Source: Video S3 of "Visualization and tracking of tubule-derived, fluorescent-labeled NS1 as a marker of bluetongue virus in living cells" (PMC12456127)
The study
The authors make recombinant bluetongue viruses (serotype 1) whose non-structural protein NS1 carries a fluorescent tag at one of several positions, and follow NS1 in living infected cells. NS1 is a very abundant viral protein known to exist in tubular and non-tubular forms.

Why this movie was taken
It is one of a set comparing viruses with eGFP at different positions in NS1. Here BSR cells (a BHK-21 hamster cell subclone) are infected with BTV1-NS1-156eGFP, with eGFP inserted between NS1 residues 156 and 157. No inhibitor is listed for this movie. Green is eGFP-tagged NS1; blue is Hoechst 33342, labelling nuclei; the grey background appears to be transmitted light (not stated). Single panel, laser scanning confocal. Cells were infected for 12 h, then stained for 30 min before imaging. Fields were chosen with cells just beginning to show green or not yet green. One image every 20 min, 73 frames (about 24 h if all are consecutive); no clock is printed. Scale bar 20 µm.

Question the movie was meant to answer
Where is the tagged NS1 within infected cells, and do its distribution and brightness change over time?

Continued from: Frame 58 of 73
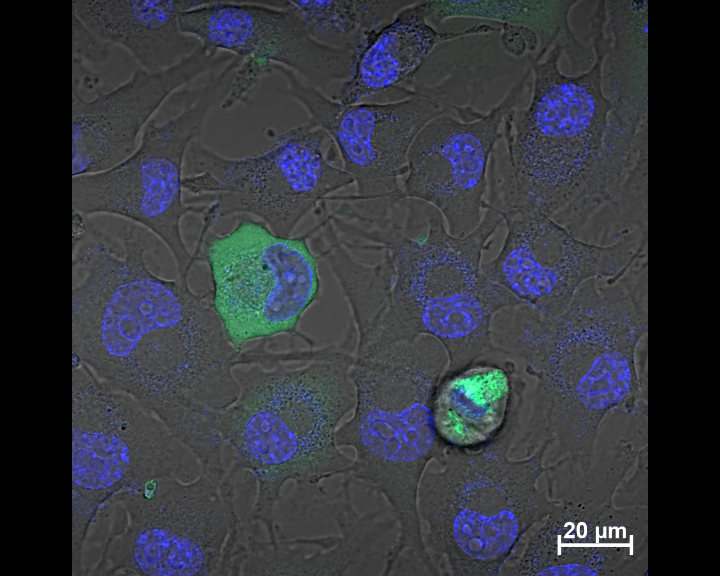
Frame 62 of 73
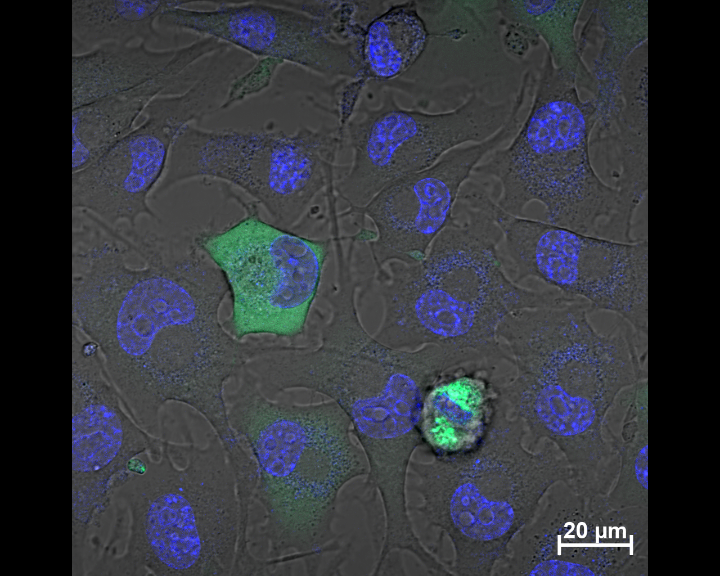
The second cell now blebs, making a death programme more likely than simple rounding. Its surface stays smooth for the first hour, then becomes covered in small protrusions within the last 20 minutes, a change typical of actomyosin contraction against a weakening cortex. In other work bluetongue virus triggers apoptosis in mammalian cells, which would fit, but the small nucleus has not visibly fragmented. The NS1 mass that had broken into dim patches becomes dense and bright again, so my suggestion that it was dispersing or degrading now looks weaker; movement through the optical plane explains it better. Both masses survive the blebbing, and no NS1 visibly spills out.

The leading cell spreads into an angular shape, its NS1 still smooth and unclumped. The cell below it extends a lobe filled with diffuse NS1 and brightens slightly, probably through slow synthesis. Near the upper edge, a cell without clear NS1 also rounds and withdraws its processes, so contraction here is not specific to strong NS1 expression.

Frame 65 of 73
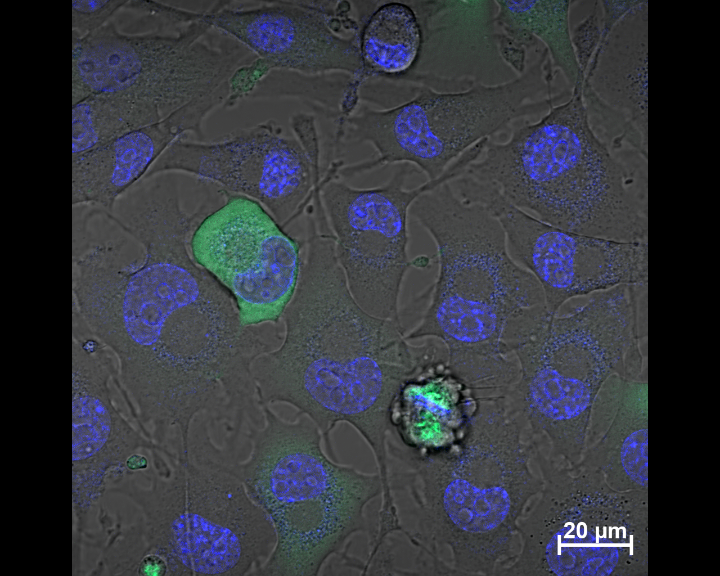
The second cell advances further into a death-like state: its blebs grow larger and more numerous, then begin to thin out at the end, supporting sustained cortical contraction. Its nucleus narrows to a slab between the NS1 masses, perhaps squeezed by them, and its Hoechst signal gathers along the nuclear rim, resembling early chromatin condensation. Within the last 40 minutes one large, clear bleb comes to hold small Hoechst-positive specks, possibly shed nuclear material. Apoptosis now fits better, although no caspase or membrane reporter tests it. The blebs contain little visible NS1, suggesting that the remaining protein is held in cohesive masses too large or too well anchored to flow into them.

The leading cell pulls in its corners and compacts, with its nucleus swinging around the organelle-rich zone. Its NS1 remains smooth and abundant. A neighbour beside the blebbing cell moves away and spreads toward the leader, carrying a very faint NS1 haze. At the upper edge, an NS1-positive cell with smooth signal and an intact nucleus comes further into view. A small, rounded, NS1-rich body lies at the lower edge; without a visible nucleus, it is more likely a cell fragment than a newly expressing cell.

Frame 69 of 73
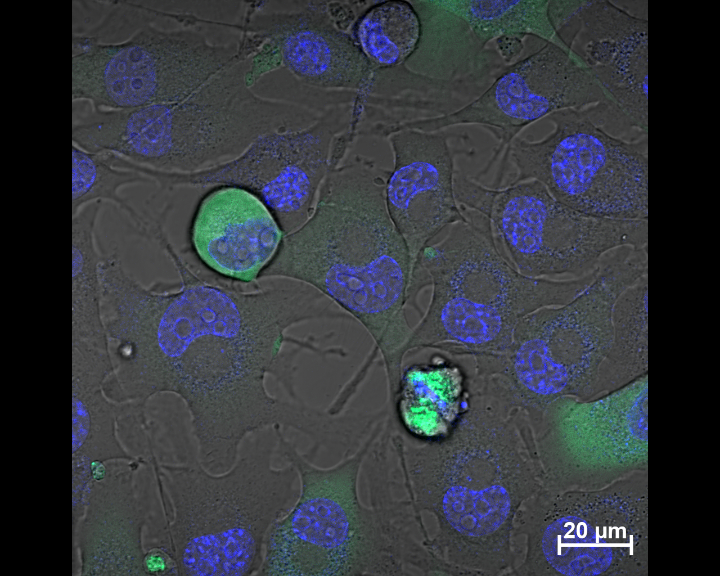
The leading cell now rounds up too, the first time it has lost its spread, motile form. Over these 80 minutes it steadily draws in its lower tail and flattened margin, ending nearly spherical with a lumpy nucleus. Its NS1 stays smooth, so rounding does not require visible clumping. Infection damage is plausible. Bluetongue virus provokes abnormal mitoses in BHK-21 cells in other work [PMC3874736], but preparation for mitosis looks less likely here, because nucleoli remain visible and the chromatin is not condensed into chromosomes.

The second cell's blebbing subsides, mostly in the first 20 to 40 minutes, leaving a compact body with dense NS1 masses. The specks in its bleb give way to one bright, round Hoechst-positive body, and the slab-like nucleus resolves into a row of compact, bright lumps. Condensed chromatin breaking up after blebbing makes apoptosis the best reading, though without a caspase reporter.

The cell between these two spreads into vacated space with a slightly stronger diffuse NS1 haze. A brighter, unclumped NS1-positive cell advances from the opposite edge. The round NS1-rich body still shows no nucleus, supporting a fragment.

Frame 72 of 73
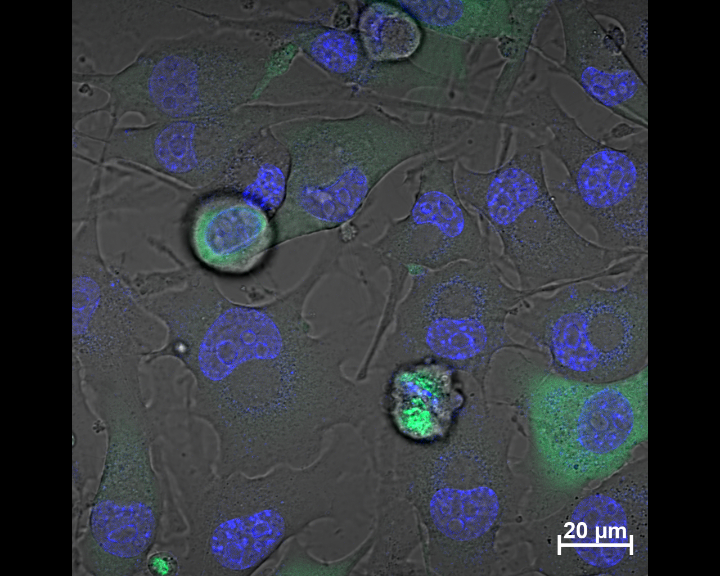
The leading cell completes its rounding, now lifted and nearly spherical, and its cytoplasmic NS1 dims sharply. The signal stays bright for 20 minutes, then fades over the next 40 as the cell contracts, leaving diffuse NS1 mainly on one side of the nucleus. Leakage through a failing membrane would fit, but so would rounding out of the optical plane. Its nucleus smooths from lumpy to oval, probably as cell flattening and organelle pressure relax; visible nucleoli still argue against mitosis beyond its earliest stage.

The second cell stays compact with clumped NS1, its upper mass somewhat reduced. Its marginal Hoechst-positive body fades while the bleb holding it remains, so it has more likely left the optical plane than dispersed. The main nucleus now lies as a few separate Hoechst-bright lumps, keeping the case for nuclear fragmentation.

The cell between them retracts its long tail and spreads the other way, its diffuse NS1 slightly stronger. The bright newcomer now shows an intact nucleus amid smooth NS1, so high expression without clumps is not unique to the leader. The rounded upper cell without clear NS1 loses its crisp nuclear outline, suggesting deterioration or defocus.

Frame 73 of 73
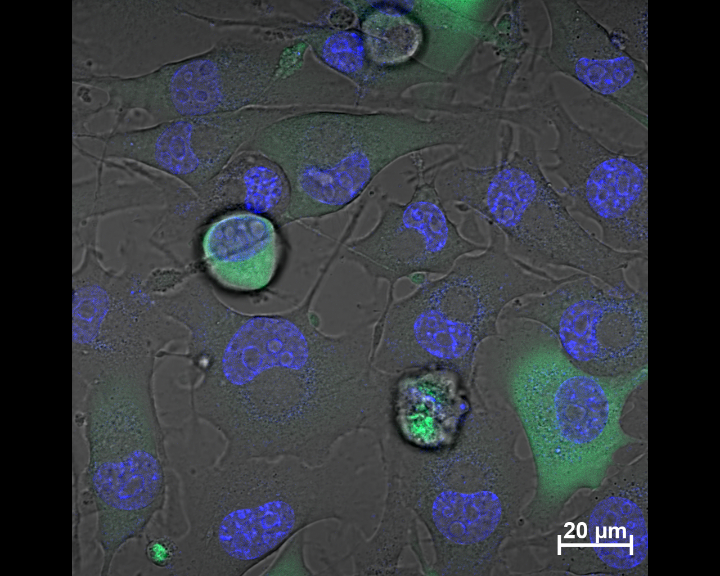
The leading cell stays rounded but regains a bright, smooth NS1 signal within these last 20 minutes, filling the cytoplasm beside a nucleus now pushed to one side. Leakage through a failing membrane, which I offered for its dimming, now looks unlikely; cell rotation or movement through the optical plane explains the recovery better. Visible nucleoli still give no sign of mitotic chromosomes, so why it rounded remains open.

The second cell keeps its contracted, rough form, but its NS1 clumps look smaller and dimmer, through breakdown or defocus. The Hoechst-positive body in its marginal bleb is bright again, so its fading was a focus effect; together with the broken-up main nucleus it supports apoptotic fragmentation, still without a direct death reporter.

The bright newcomer spreads with diffuse NS1 around an intact nucleus, and the cell at the upper edge shows stronger, smooth NS1. Across this movie, tagged NS1 therefore mostly remains dispersed and increases slowly, while one cell assembles coarse clumps before collapsing. Whether those are tubules, and whether they contribute to collapse, cannot be decided here.

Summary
Bluetongue virus replicates in the cytoplasm, where host ribosomes make NS1; here tagged NS1 fills the cytoplasm and is largely excluded from nuclei. Times assume consecutive frames.

At the start, two cells clearly express NS1. The leading cell keeps it smooth for 24 h while migrating and repolarizing, then rounds from about 22 h.

The second cell starts dimmer and assembles its NS1. A ring about 2 µm wide appears near 6 h, a clumped network forms beside the nucleus by 8 h, its signal passes the leader's near 10.5 h, and by 14 h coarse NS1 fills nearly the whole cell. It contracts from about 15 h, splits its NS1 into two masses by 16 h and blebs from about 20 h. Its chromatin then gathers at the nuclear rim and breaks into bright lumps, with a Hoechst-positive body in a bleb. Apoptosis is the best reading, without a direct reporter.

Several other cells gain weak, diffuse NS1 from about 15 h, and a brighter unclumped cell migrates in late. Late expression could reflect viral spread or slow initial infections.

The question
The movie answers this partly. NS1 is cytoplasmic throughout and diffuse in most positive cells (frames 1, 58, 73). Its distribution changes strongly in one cell: a ring by frame 18, a network at 25, dense filling at 42, and separate masses by 50 that persist, though smaller and dimmer, at 73. That cell's in-plane signal rises about sevenfold from frame 14 to 42, a lower limit because it saturates from about frame 33. The leader's level falls by about a quarter to a third as it spreads (frame 17) and doubles as it compacts (frame 46), with no lasting rise in its total. Confocal images cannot tell tubule bundles from aggregates or membrane-bound NS1, and one clumping cell cannot show how typical this is for the 156 insertion. In the companion 534 and 552 movies most positive cells already carry coarse clumps.

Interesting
1. NS1 assembly appears uncoupled from abundance: the dimmer cell clumped while the leader stayed smooth. The clumping cell was accumulating NS1 faster, so rate may matter more than level; a nucleation step, infection stage or viral variant could also explain it. Moderately sure, from one cell; test with many tracked cells, FRAP and correlative electron microscopy.

2. The second cell's rounded, NS1-poor zone resembles rounded zones nested in indented nuclei of neighbours with little or no NS1 (frames 42, 58, 73). This favours a centrosome-Golgi region and weakens my viral-inclusion suggestion, although neighbours may be infected early. NS1 gathers at the centrosome in other infected BHK-21 cells [PMC3874736], so the small foci inside the zone could mark it. Moderately sure; stain Golgi, centrosome and NS2, with uninfected Hoechst-stained controls.

3. Rounding does not require visible clumps: the leader rounded with smooth NS1, and an upper cell without clear NS1 rounded too. The companion 552 movie also holds rounded cells with broken-up nuclei and little visible NS1. Bluetongue virus causes apoptosis in mammalian cells [PMC3002312], but imaging stress or Hoechst toxicity could contribute. Fairly sure of the observation, not the cause; compare uninfected imaged cells, caspase and membrane-integrity reporters, and caspase inhibition.

